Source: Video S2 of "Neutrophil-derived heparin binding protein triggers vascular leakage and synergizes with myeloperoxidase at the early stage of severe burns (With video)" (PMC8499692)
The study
The authors ask what makes blood vessels leak early after severe burns, and what neutrophil granule proteins do in this. They image vessels in living, anaesthetised C57BL/6 mice given a scald burn, a sham procedure or injected proteins.

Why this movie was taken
It is the sham group, the comparison for the burned and protein-injected mice. Sham mice were treated with 37°C water instead of boiling water. A flap of abdominal skin was freed, gently pulled back and viewed on a Zeiss LSM 900 confocal microscope. Red is Texas Red dextran (70,000 MW, 25 µg/g), injected into the tail vein as a plasma tracer, so it shows where plasma is. A grey signal also appears in some frames; the paper does not say what it is. Single panel. The video represents a 30-minute shot; no clock is printed and the frame interval is not given. Scale bar 50 µm.

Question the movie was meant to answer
How is the plasma tracer distributed inside and outside the vessels of a sham-treated mouse, and does this change during the recording?

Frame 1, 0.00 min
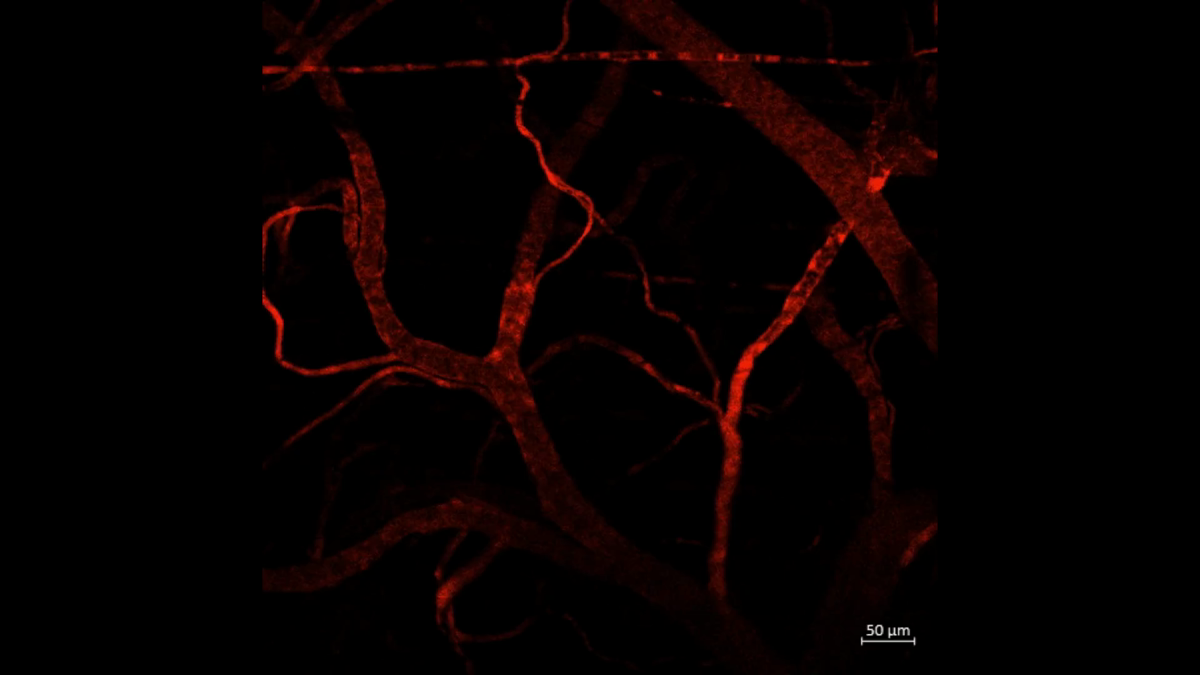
The microvessels under the abdominal skin are holding their plasma in: Texas Red dextran fills a branching network with crisp edges, while the tissue between vessels is nearly black. The thin, winding tubes are capillaries. Several join wider vessels that merge into a Y-shaped trunk, probably a venule, although the tracer alone cannot separate venules from arterioles.

At 70,000 MW, the dextran is close to albumin in size. In other work, healthy continuous endothelium, sealed by VE-cadherin-based junctions and lined by glycocalyx, lets such molecules cross only slowly, keeping the protein gradient that holds water in the blood. When inflammation opens those junctions, especially in postcapillary venules, tracer spreads into the interstitium as a haze. The study asks whether burns, and proteins released from neutrophil granules, do this; this 37°C-treated mouse shows what handling and exposing the skin do without a burn.

Blood cells also reveal themselves by excluding the dextran. Dark gaps break the plasma column in the long, straight capillary, as expected for red cells in single file, and mottle the wider lumens. Their dilution of plasma, along with depth, probably makes large vessels dimmer than many capillaries. The barrier therefore looks intact at the start, though one frame cannot give a leak rate.

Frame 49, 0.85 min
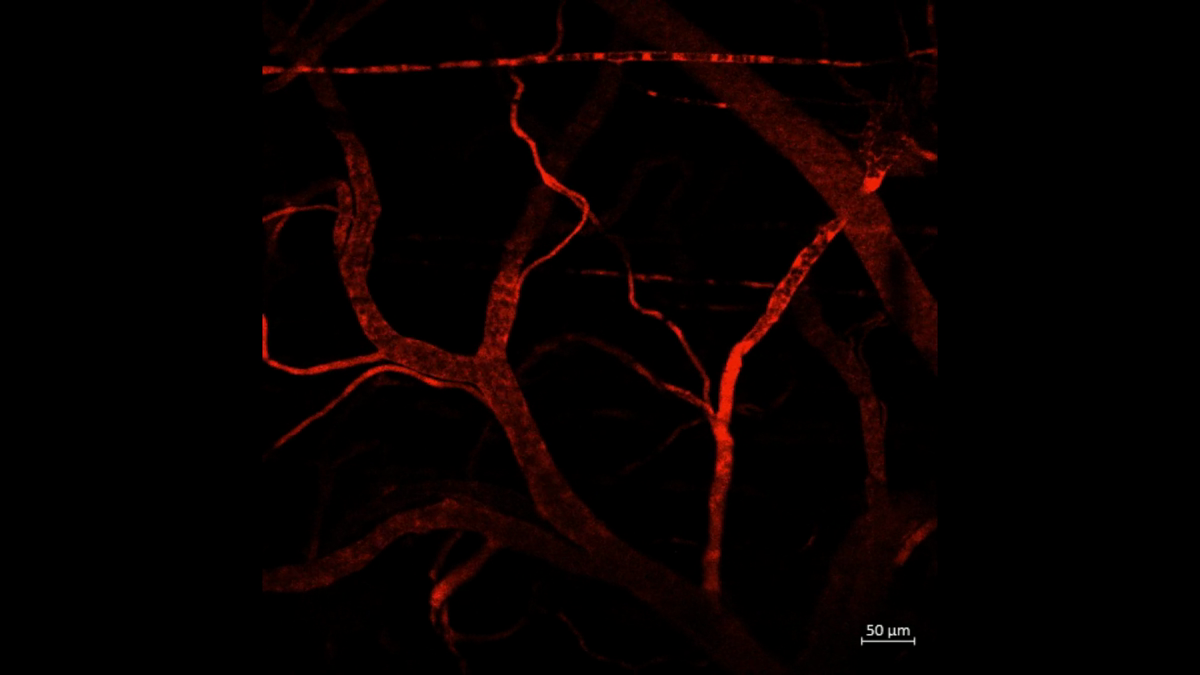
The endothelium is still holding plasma inside the vessels. Walls stay sharp, and no Texas Red dextran haze builds up between them, even around the venule-like trunk where inflammatory leak would be expected first. Under a minute is too short to exclude slow leakage, but handling and exposing the skin have not caused an abrupt barrier failure here.

Flow is uneven. Mottling in the Y trunk is new in every image, so cells are streaming through it. In the long straight capillary, however, the same series of dark gaps persists, and in the upper bright vessel a cluster of rounded dark cells keeps its arrangement. One gap in the arching capillary creeps roughly 20 µm toward the bright vessel. In brain capillaries, red-cell shadows that stay put between frames are scored as stalls (PMC10495839), so part of this bed is probably stalled or creeping.

Thin straight capillaries parallel to the long one show more clearly now. They probably supply the panniculus carnosus, since capillaries in striated muscle run along the fibres. They were faintly visible before, and the tissue jerks sideways as their brightness changes, so motion through the focal plane explains this better than capillary recruitment or extra tracer.

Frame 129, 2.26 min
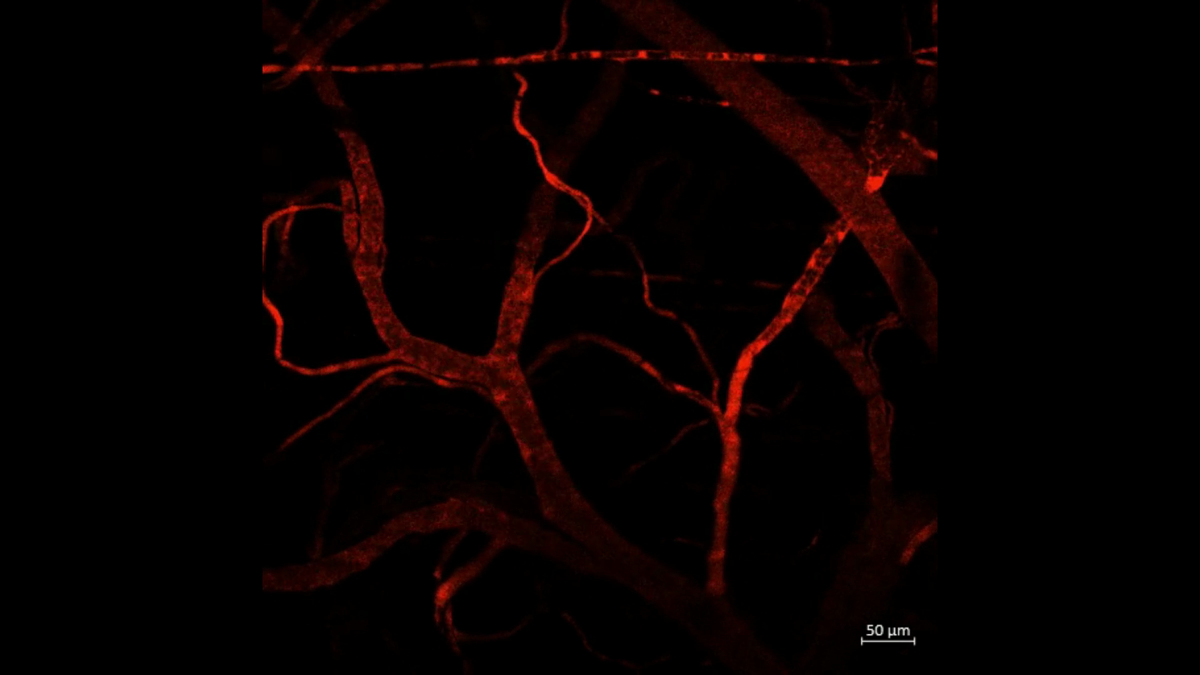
The endothelial barrier is still holding. By 2.26 min no Texas Red dextran haze has built up outside any vessel, including the venule-like Y trunk, so sham treatment and skin handling have provoked no visible leak so far. Cells keep streaming through the trunk, but the bright vessel's cells hold their places and the straight capillary's gaps keep their order. The gap creeping along the arching capillary advances another 35 µm or so toward the bright vessel.

The arching capillary dims and brightens, and its slender neighbour does the reverse. Uneven splitting of red cells and plasma at branch points could do this, but the dips at 1.06 and 1.58 min each last a single image and come with a sideways jerk of the tissue, so a shift in focal depth is more likely than a change in flow.

The Y junction and the bright vessel both end about 12 µm to one side, while the long straight capillary hardly moves. This refines my earlier remark on tissue motion: breathing or settling probably slides the fat-level vessels past the muscle layer in the loose flap. The movement brings more of a capillary loop beside the venule-like branch into view; it is not new growth.

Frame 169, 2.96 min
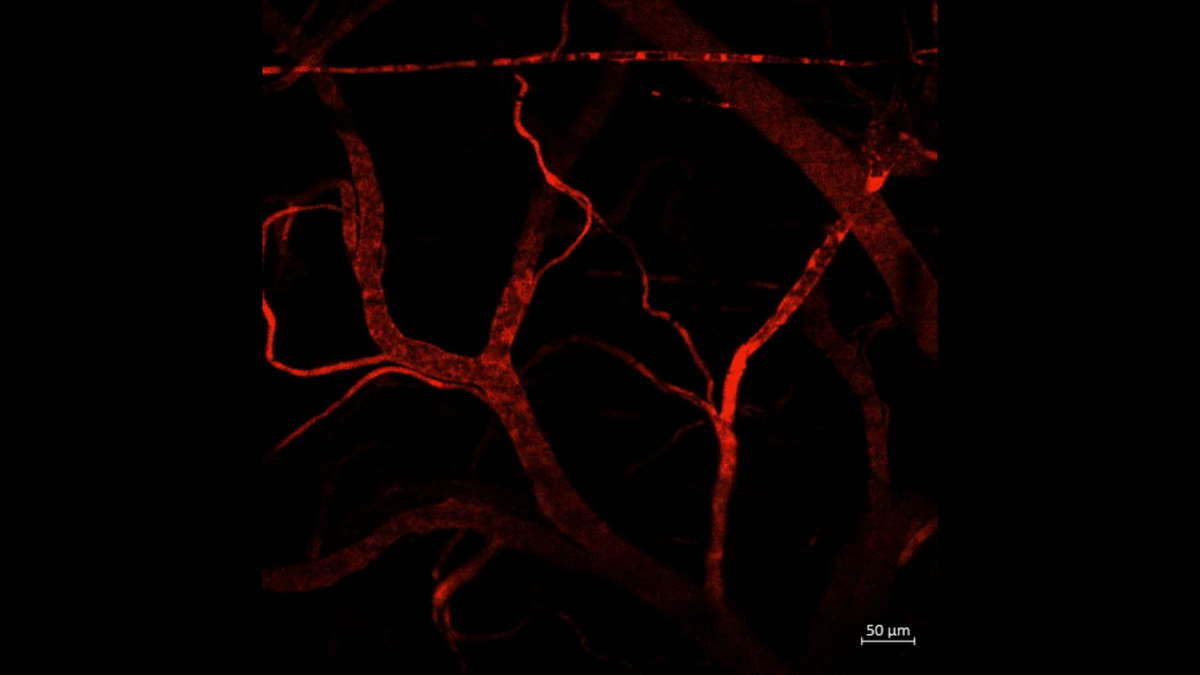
The endothelium still shows no sign of opening. The spaces around the Y-shaped trunk and capillaries stay nearly black at 2.96 min, so no visible Texas Red dextran is collecting outside the vessels. Coarse mottling in the trunk keeps changing as blood cells stream through, whereas the slender capillary that joins the bright vessel, like the bright vessel itself, holds almost the same pattern of cells and plasma throughout. Flow in those two is probably stalled.

The tissue stays fairly steady until about 2.84 min, then jumps within one frame interval. The Y junction and the bright vessel both shift about 5 µm, the left arm little, and the long straight capillary barely moves. In that same step the arching capillary dims, while its slender neighbour and the trunk brighten. This reverses the earlier contrast between the two capillaries, and its timing strengthens the case for a change in focal depth as the loose flap tilts, rather than a lasting diversion of flow. With their cells nearly stationary, rerouted flow is an even poorer explanation. A breath is a likely cause.

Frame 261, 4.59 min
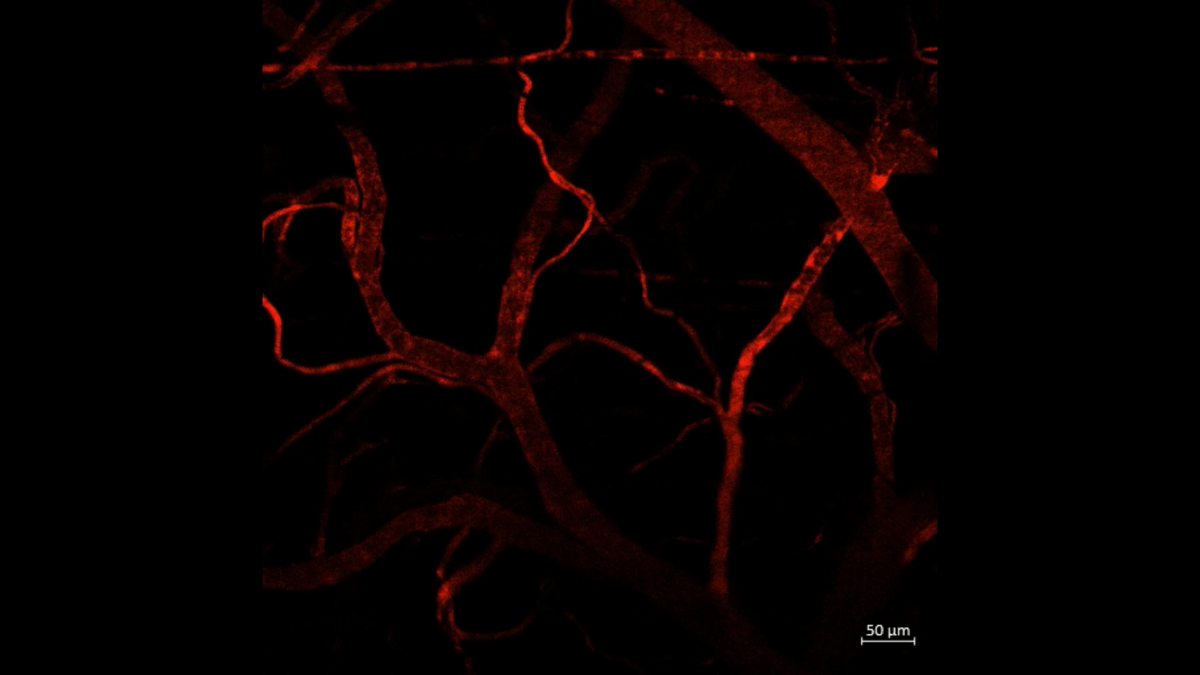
The endothelium still retains its plasma at 4.59 min: the tissue beside the Y trunk and the capillaries stays nearly black. Near 4.54 min the trunk and the bright vessel dim together in a single step, by roughly a fifth to a quarter, but the tracer they seem to have lost has not appeared outside them. The broad diagonal vessel stays at least as bright, which argues against general clearance of dextran from blood. The flap probably carried the dimmer vessels partly out of focus.

The jump near 2.9 min proves to be brief, since the next image returns to the earlier position and contrast, as a breath would allow. The arching capillary then holds a steady brightness apart from single-image dips, and brightens in the same 4.54 min step that dims the trunk. The Y junction has shifted about 8 µm from its position at 2.96 min, and other fine branches sharpen, so the tissue has probably tilted.

In this plane the arching capillary can be followed to the trunk's edge. It may link the bright vessel to the venule-like trunk, though one could simply cross the other. Changing mottling shows that blood still moves in the trunk, while cells in the bright vessel and most of the arching capillary stay put.

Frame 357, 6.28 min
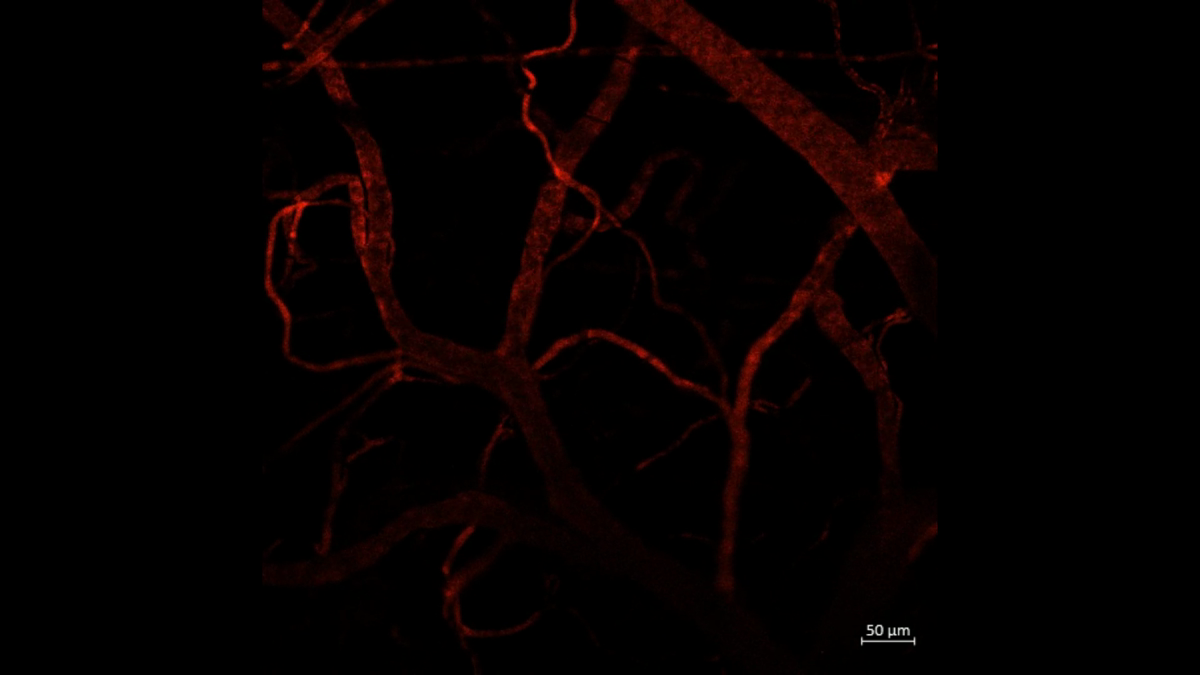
The endothelium is still retaining plasma at 6.28 min. The most sensitive place to see this is the slit, only a few micrometres wide, between the left arm of the Y trunk and the small vessel running beside it. Escaping Texas Red dextran should fill that space quickly, yet it stays dark throughout. Changing mottling shows that blood cells are still passing through the trunk and its arms, but the arching capillary and the bright vessel keep their fixed pattern of cells.

The long straight capillary and its parallel, probably muscular neighbours fade, while the Y trunk's right arm and a winding vessel beside it become clearer. The broad diagonal vessel keeps its signal, so the optical plane has probably moved out of the muscle layer rather than perfusion having shifted there.

A steady sideways drift of about 7 to 8 µm brings a whole capillary loop into view, ending at the trunk's left arm. The arching capillary also reaches the trunk's edge more brightly, making a true connection more likely. Such converging tributaries would suit a collecting venule, though flow direction remains unresolved.

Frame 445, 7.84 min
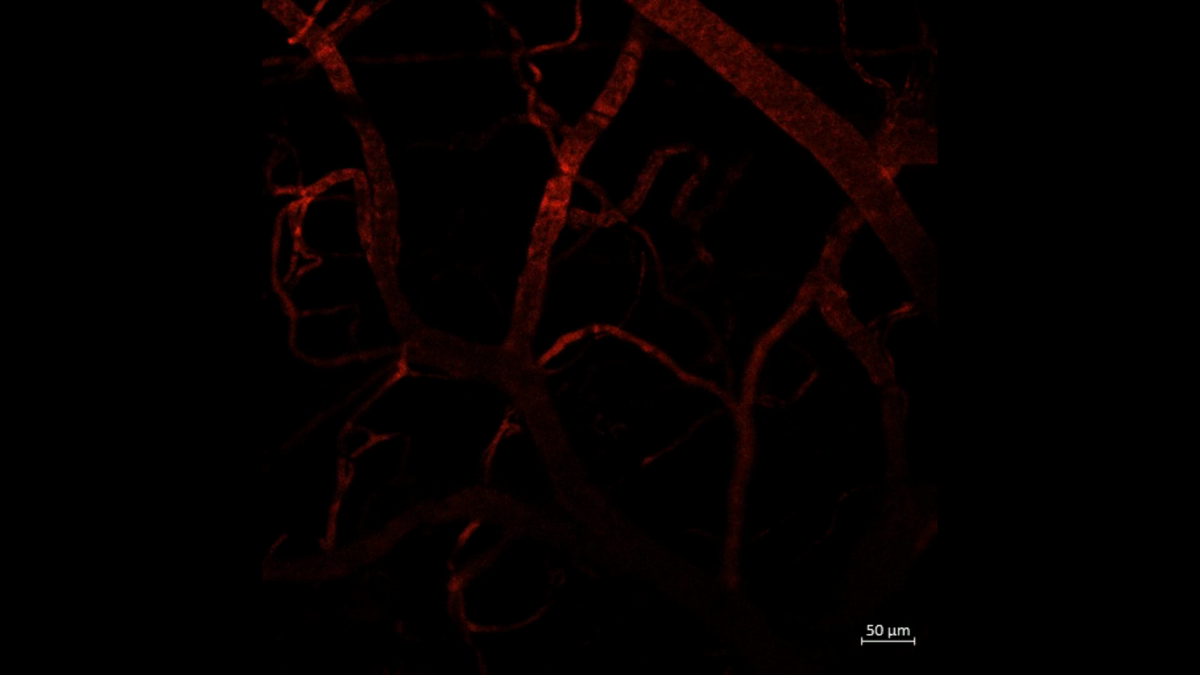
The endothelium is still keeping Texas Red dextran in the blood at 7.84 min, with no haze around the Y trunk or between its arms. The slit beside the left arm is less distinct than before, but both vessels bordering it have dimmed and the tissue around them stays dark, so blurring as the vessels leave focus explains this better than leak.

The trunk and left arm fade while the right arm brightens. Fine capillaries beside the left arm and the winding vessel beside the right arm also emerge, as the long straight capillary keeps fading. The changes build up over about a minute and a half, suggesting slow settling of the flap rather than a single breath, and not newly opened capillaries.

Blood cells show more clearly in the right arm, where coarse dark patches rearrange as plasma is displaced. A narrow dark line across its upper part persists instead, so it is probably an unlabelled structure lying over the vessel, not a passing cell.

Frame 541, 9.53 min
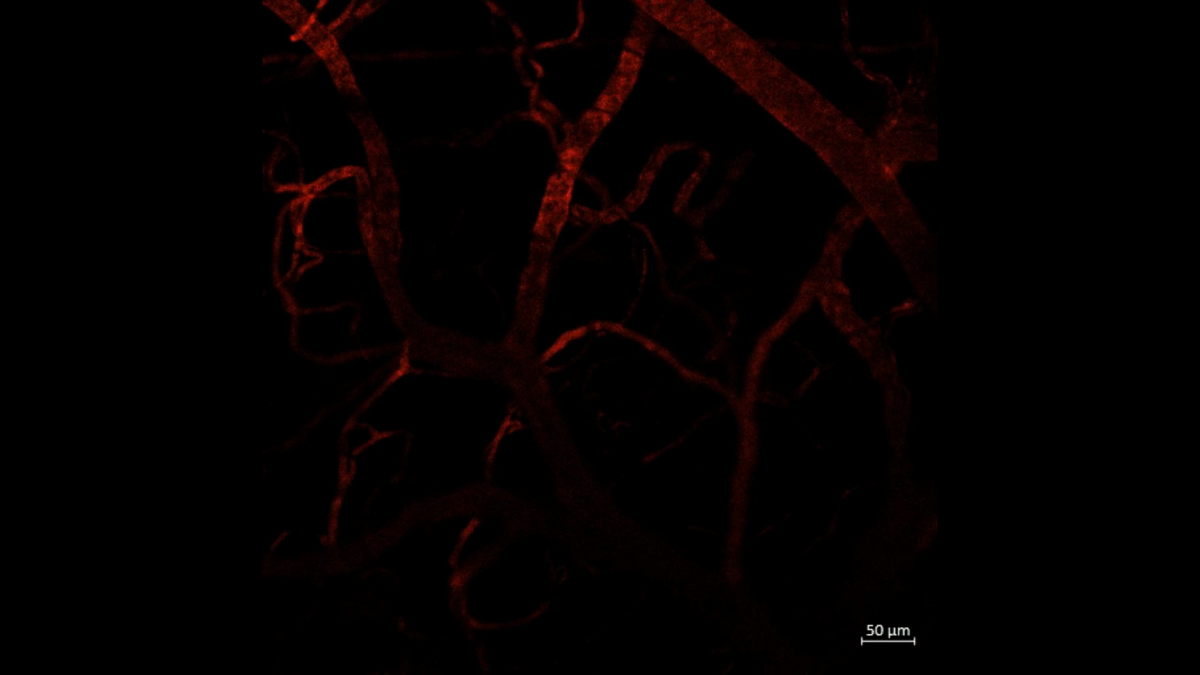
The endothelium is still holding Texas Red dextran in the blood at 9.53 min. Tissue enclosed by the bends of the winding vessel stays nearly black, although plasma runs on several sides of it. With no visible change in vessel width either, sham treatment has so far provoked neither detectable leak nor obvious dilation or constriction.

Blood is still flowing in the Y trunk's right arm, where coarse dark patches rearrange at every step as cells displace plasma. I see no patch held against its wall, so nothing suggests firmly attached leukocytes there, though unlabelled cells could be missed. The arching capillary differs: its bright and dark stretches keep their places, so its cells are probably stalled. The narrow dark line across the right arm persists and travels with the tissue, supporting an overlying structure. The broad diagonal vessel looks more even, probably because its cells pass too fast or too densely to resolve.

The flap shifts only a few micrometres and vessel brightness changes little, so the earlier settling has slowed.

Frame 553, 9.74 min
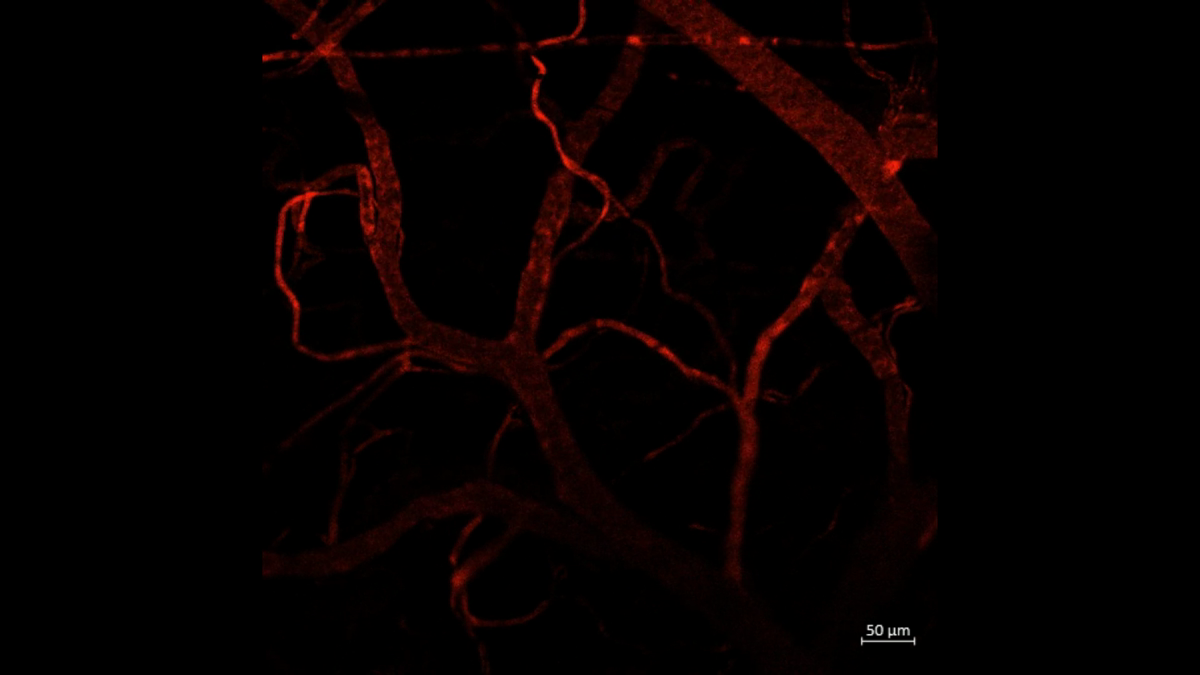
The endothelium is still holding plasma in, and the return of a sharper view tests that reading. The slit between the Y trunk's left arm and the small vessel beside it is crisp and dark again, so its earlier loss of definition was blur rather than Texas Red dextran leaking into it.

In about 12 seconds of movie time the slow loss of focus of the past few minutes largely reverses. A fine capillary crossing the right arm sharpens first, then the long straight capillary, while the right arm's upper part and the winding vessel fade. The bed keeps its accumulated sideways displacement of about 20 µm, so this is a change of depth, by refocusing or flap movement, not recruitment. The straight capillary's plasma column is still broken by dark gaps, so it had not emptied, but these gaps only creep between images and do not prove brisk perfusion.

The crossing capillary appears to fork, one branch running to the bright vessel as the arching capillary's slender neighbour, the other curving to the right arm's edge. It may be a second link between bright vessel and trunk, though that last contact could be overlap.

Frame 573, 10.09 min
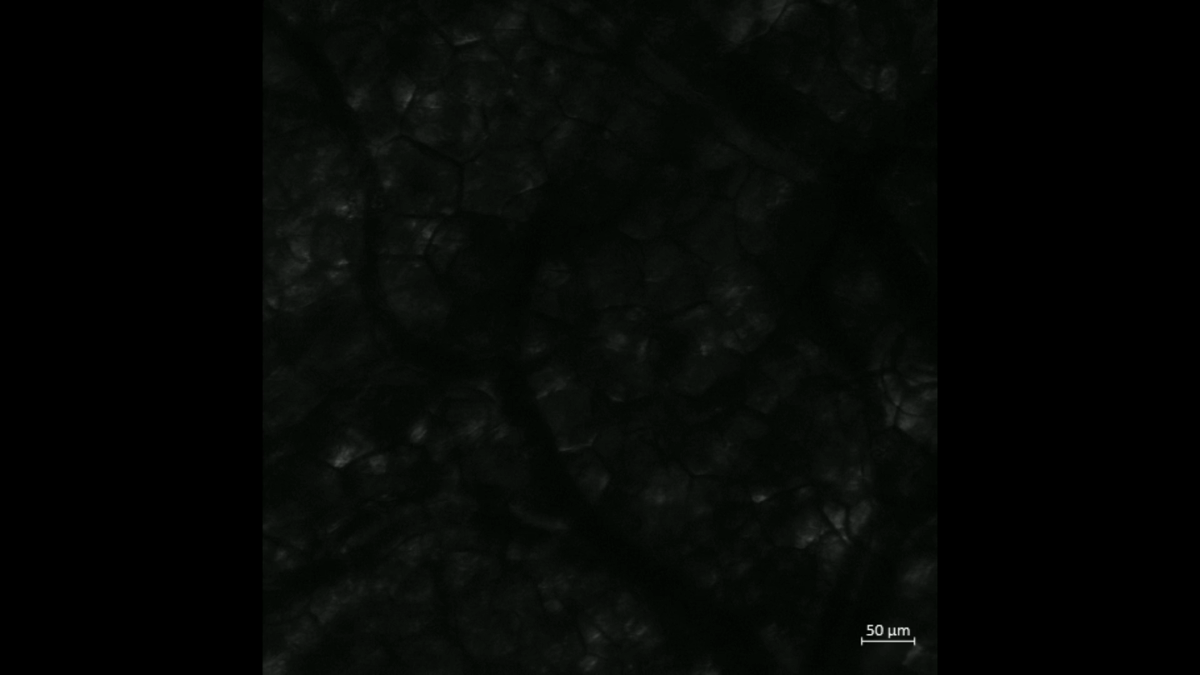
The endothelium still holds its plasma in through 9.97 min, with sharp vessel edges and dark tissue between them. From 10.04 min the recording shows the unidentified grey signal instead of Texas Red dextran, so the tracer's disappearance is neither loss of blood flow nor leak, and the barrier cannot be judged at 10.09 min.

The grey view reveals the tissue the vessels serve. Closely packed, rounded to polygonal cells, roughly 30 to 70 µm across, fill the spaces between them, and are most likely adipocytes. They could be dermal or subcutaneous fat, which in rodents lie on opposite sides of the panniculus carnosus (PMC10920283). The Y trunk, its left arm and the broad diagonal vessel run through them as dark bands; haemoglobin absorption could explain this if the signal is transmitted or reflected light.

This refines my earlier reading: those black spaces are not open interstitium. If these cells lie at the vessels' depth, leaked dextran would first occupy thin seams between them, so slight leakage could look like a faint mesh rather than a haze.

